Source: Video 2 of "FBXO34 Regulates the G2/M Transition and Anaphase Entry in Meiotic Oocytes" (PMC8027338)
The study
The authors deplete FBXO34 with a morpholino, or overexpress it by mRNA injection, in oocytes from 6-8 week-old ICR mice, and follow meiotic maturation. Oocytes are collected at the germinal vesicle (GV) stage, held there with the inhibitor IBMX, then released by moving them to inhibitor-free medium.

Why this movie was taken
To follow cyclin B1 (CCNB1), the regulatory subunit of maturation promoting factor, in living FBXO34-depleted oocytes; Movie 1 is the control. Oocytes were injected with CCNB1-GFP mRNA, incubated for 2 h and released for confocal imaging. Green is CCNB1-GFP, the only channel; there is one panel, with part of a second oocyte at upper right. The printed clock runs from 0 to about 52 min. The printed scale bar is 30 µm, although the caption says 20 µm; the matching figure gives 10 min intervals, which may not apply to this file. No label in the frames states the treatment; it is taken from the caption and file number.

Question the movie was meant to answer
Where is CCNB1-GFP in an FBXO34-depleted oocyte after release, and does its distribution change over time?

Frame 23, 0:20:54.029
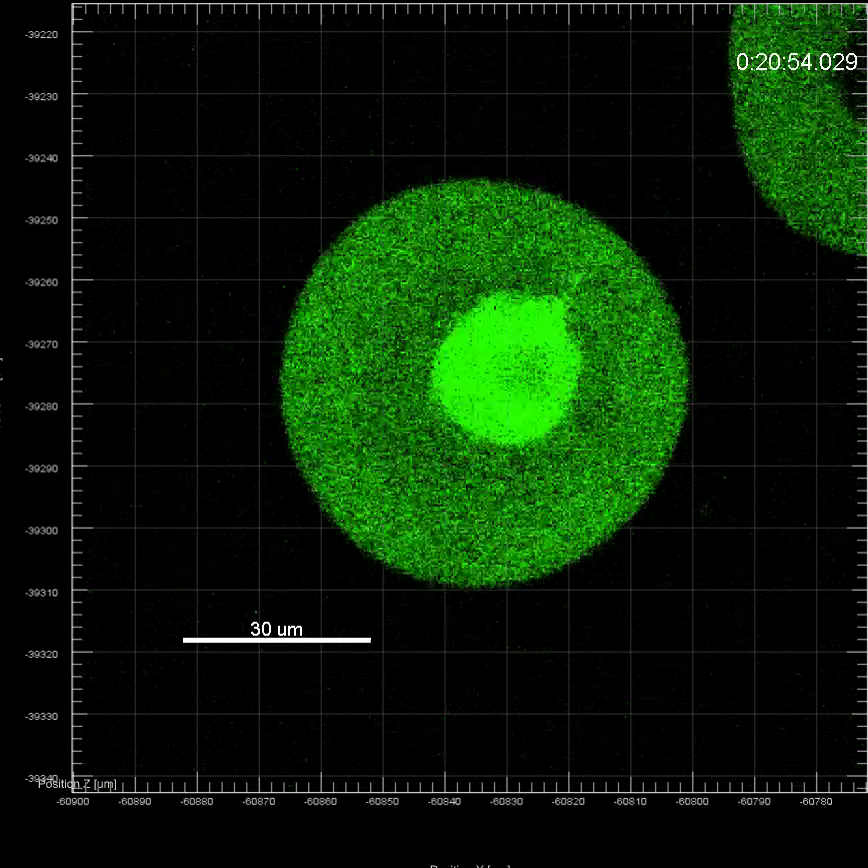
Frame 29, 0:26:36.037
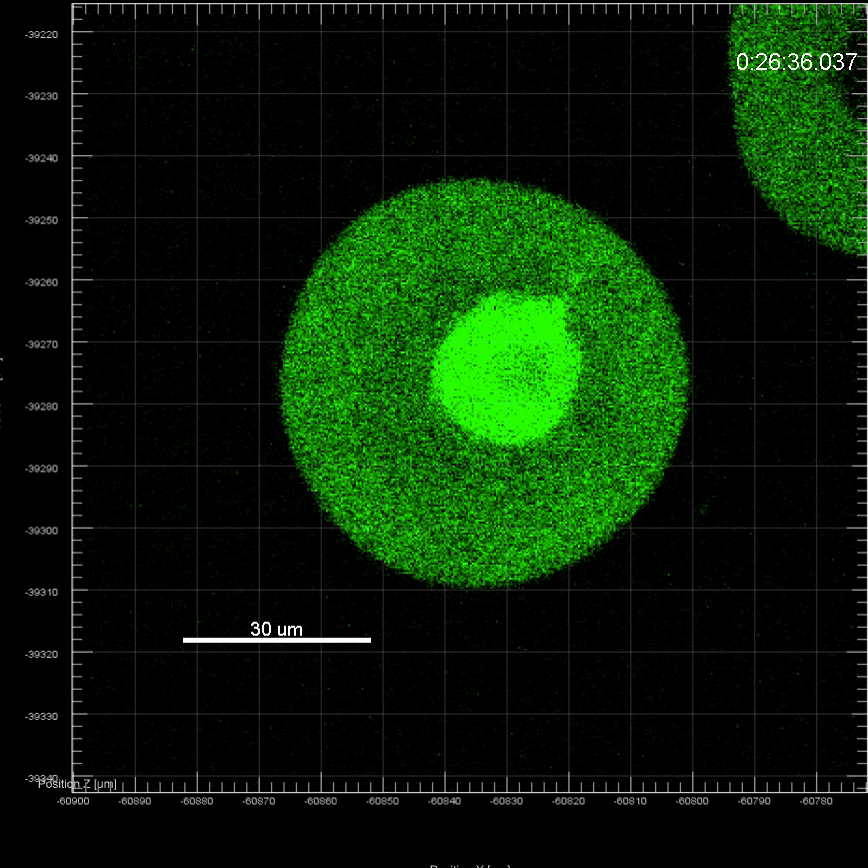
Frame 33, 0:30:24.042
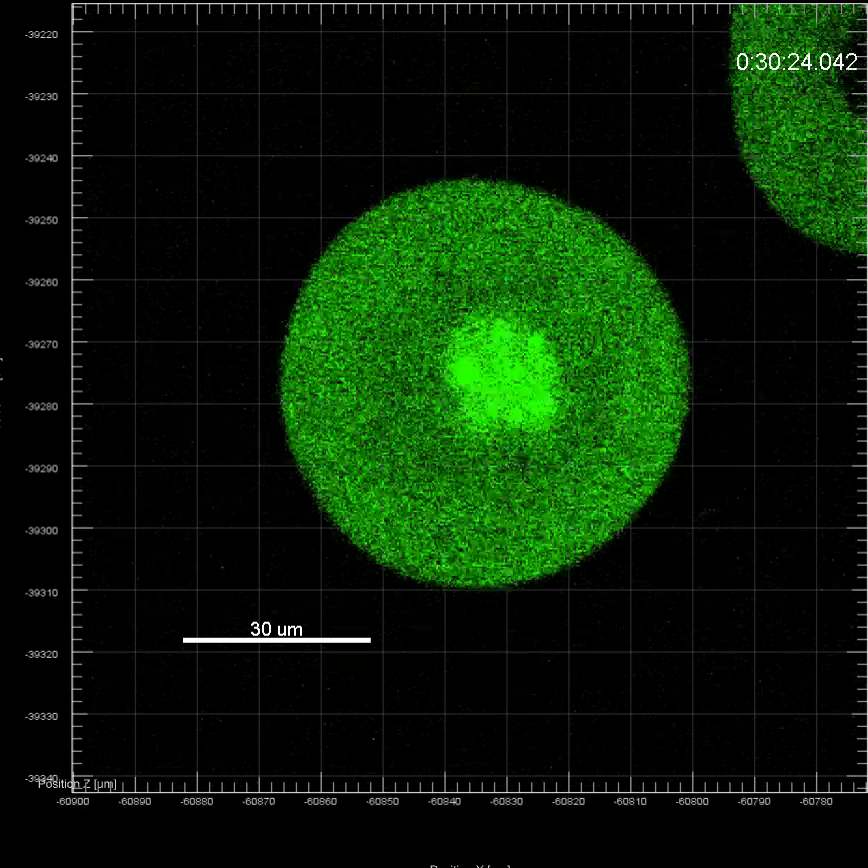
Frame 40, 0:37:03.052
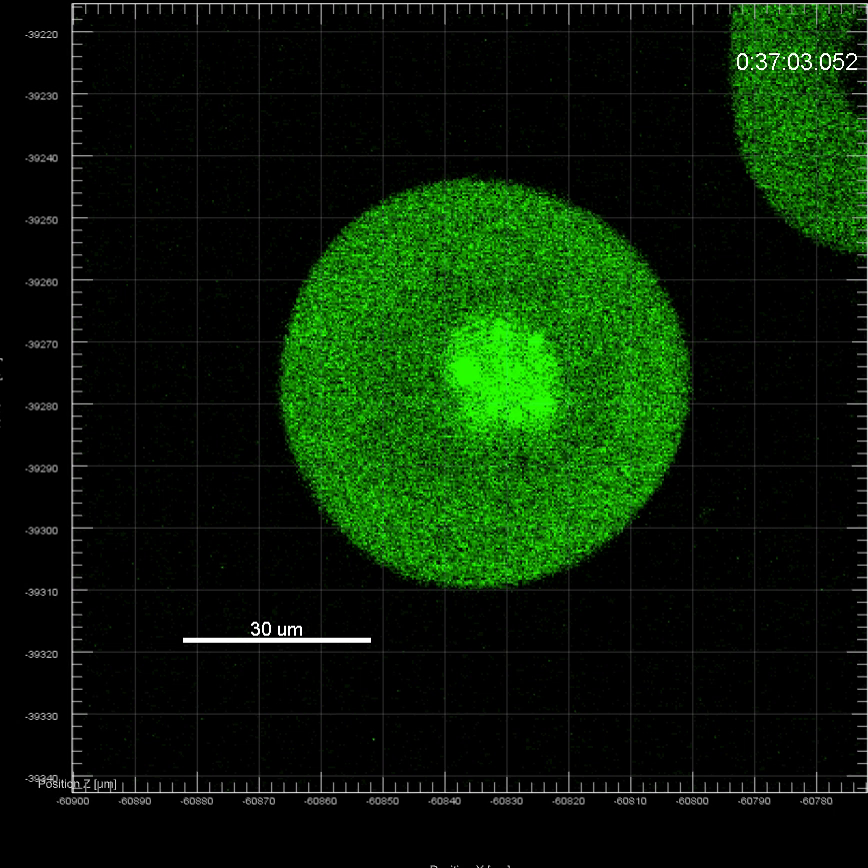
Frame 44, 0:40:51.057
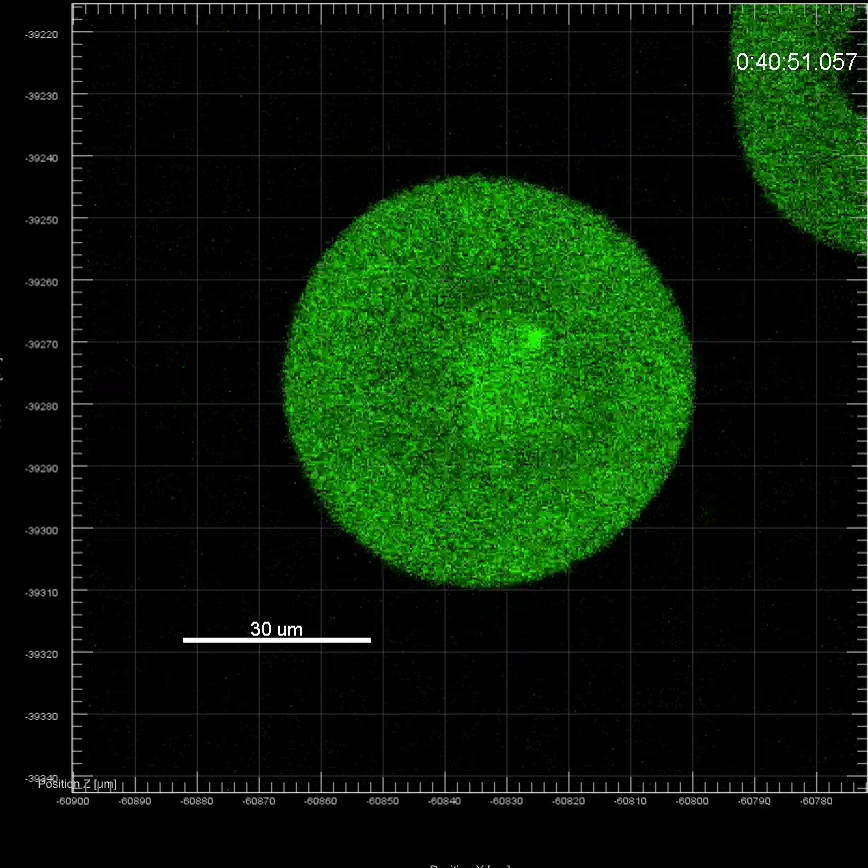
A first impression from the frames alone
The corner of the filled nucleus, the faint streak beyond it, a clump in the remnant and the last persistent CCNB1-GFP spot lie along the same radius. Seen: the nucleus fills with an angular corner not visible while it was excluded, and a faint streak continues outward from it. After probable breakdown, a small clump sits on roughly the same radius several µm further in, and the roughly 3 µm spot outlasts the other clumps at that clump's position. Known: in mouse oocytes, microtubule-organizing centres on the GV envelope are stretched by dynein before and around breakdown, and cyclin B1 binds such structures in other cells. Inference: one perinuclear organizing centre may have deformed the envelope, marked where it opened, and then kept cyclin B1. Alternatives are chance alignment, cell rotation, condensed chromosomes or a reporter aggregate. The notes treat the corner and the spot separately.

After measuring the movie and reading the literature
Nuclear corner and last cyclin spot share direction
In one mouse egg cell the pointed corner of the cyclin-filled nucleus and the last bright cyclin spot lie in the same direction, within about 7 degrees, but two other egg cells do not clearly repeat this, so it is probably coincidence, although late cyclin spots themselves were seen in all three cells.

The alignment holds in one of three oocytes. The tests that would identify its cause (an organizing-centre marker, DNA, GFP alone, 3D) cannot be run on these files, and the comparison with other cells came out against a link.

When a mouse oocyte resumes meiosis, cyclin B1 floods the nucleus and the envelope breaks down. The first reader noticed that the corner of the filled nucleus, a streak beyond it, a later clump and the last surviving CCNB1-GFP spot point the same way, and suggested one organizing centre behind them.

The geometry is real. The corner is at 52 degrees, the streak at 50-52, the clump at 46 and the spot at 46-49 by peak. The spot is the strongest body of its size in the last two exposures. The oocyte shows no measurable in-plane rotation. The corner was not wholly new: a weak bulge lay on that side before entry, but the largest early bulge was 132 degrees away.

The evidence is thin. The movie holds six exposures about ten minutes apart, four in the stated range. The streak begins at the corner, and clump and spot nearly coincide, leaving one match between two directions. Its chance is 3.6% for one corner, 10-20% for several, and 24% with eight clumps to choose from, and it was noticed after the fact.

The control also keeps a discrete spot after the nucleus fades, ranking first in three exposures before it becomes indistinct, so such spots are not a consequence of FBXO34 depletion. It lies at least 47 degrees from any corner of the filled nucleus; it does match a secondary bulge in the first exposure. No clump preceded it there. In Figure 3C, apparently another depleted oocyte, a bump at upper left precedes two spots to the right (hand-read). So late spots are seen in three of three cells and the alignment in one.

What the spots are is untested. Cyclin B1-GFP binds chromosomes and centrosomes in mitotic cells, and chromosomes ring the forming spindle in Video_3. Chromosomes, organizing centres and aggregates all remain open. The nearest known work shows organizing centres stretching on the oocyte nuclear envelope, but in invaginations and without cyclin.

The source paper reports nuclear entry only; its figure shows spots and a bump without comment. I found no paper linking them in limited searches.

I conclude that the alignment is present in this cell and probably chance. The modestly interesting part is the late cyclin B1 spot. Imaging pericentrin and DNA with it in 3D in many oocytes would settle its identity.

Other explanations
1. One perinuclear MTOC made the corner and then kept cyclin B1 (about 12%). For: alignment within 7 deg in this cell; streak outside the corner; MTOCs stretch on the GV envelope (PMC4501430); cyclin B1-GFP binds centrosomes in mitotic cells (PMC3594322); a late spot in the control. Against: published stretched MTOCs sit in invaginations, this is an outward corner; the spot lies about 9 um inside the corner; 0 of 2 other cells clearly align; no marker.
2. The clumps and last spot are condensing chromosomes or kinetochores, unrelated to the corner (about 40% as the identity of the spot, compatible with the leading account). For: many peripheral clumps at r 4-8 um; H2B bodies round the edge of the MAP4 ball in Video_3; cyclin B1 binds mitotic chromosomes. Against: one spot outlasts the rest; the control spot is 10-12 um from the GV centre, outside the remnant. No DNA channel.
3. Reporter aggregate or condensate (identity about 20%). For: overexpressed fusion, no GFP-only control. Against: no body at that place before entry in Movie 2.
4. Focus or partial-volume change as the explanation of the corner (about 10%). One view, unknown z; outline grows from about 21 to 24 um when filled and saturated.
5. Cell rotation (under 5%): correlation peaks at 0 to -1.5 deg.
6. Corner marks the breakdown site (about 5%): no frame shows leakage through it; the streak is seen in one exposure.

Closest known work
Nearest: PMC4501430 (opened): mouse oocyte MTOCs are stretched by BicD2-dynein along the GV envelope, in BicD2-rich invaginations, before breakdown. Same: stage and local envelope deformation. Differs: MTOC/BicD2 markers, invaginations rather than an outward corner, no cyclin spot in passages read. 
PMC3594322 (opened): cyclin B1-GFP associates with chromosomes, centrosomes and spindle in mitotic mammalian cells. Same reporter type; differs in cell type and no nuclear corner.
PMC5394759 (opened): cyclin B1-GFP filmed every 10 min entering the mouse oocyte nucleus. Same assay; passages read report only nuclear accumulation; its figures were not viewed.
PMC4319955 (opened): PLK1 at MTOCs and kinetochores in mouse oocytes. Different protein.
PMC7298293 (opened; abstract): cyclin B1 at the kinetochore corona through MAD1. PMC7265330, PMC6446853 (abstracts only): cyclin B1 at nuclear pores and unattached kinetochores in mitotic cells.
PMC6416240 (opened): cyclin B1 destruction in mouse oocytes; no such spots in passages read.
PMC7028370 (abstract only): actin spikes rupture the starfish oocyte nucleus.
PMC2096604 could not be opened.
What is left as new: a discrete late CCNB1-GFP spot in mouse oocytes (3 of 3 cells, identity unknown), and one cell in which it lines up with a nuclear corner. No paper linking the two was found in a limited search.

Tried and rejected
Treating frames as independent time points: rejected, six exposures only. Gross cell rotation: not supported. Streak as mere noise: rejected, top response in its ring, though the coarse sector scan was less specific. Late spot as specific to FBXO34 depletion: rejected, the control spot ranks first in three exposures. Control spot as noise: rejected for frames 44-64 (z 6.4 and 5.5 against cytoplasmic maxima 3.4-3.5), but by 65-74 it is only just above (3.5 against 2.9) and by 75-77 it is no longer distinct (3.1 against 3.1). In the control no body was found at that place in 33-43, so a clump preceding the spot is seen in Movie 2 only. Automatic whole-cell segmentation of Video_1 failed in a check and was redone in a check. Videos 3 and 4 sampled by eye, not informative for CCNB1.

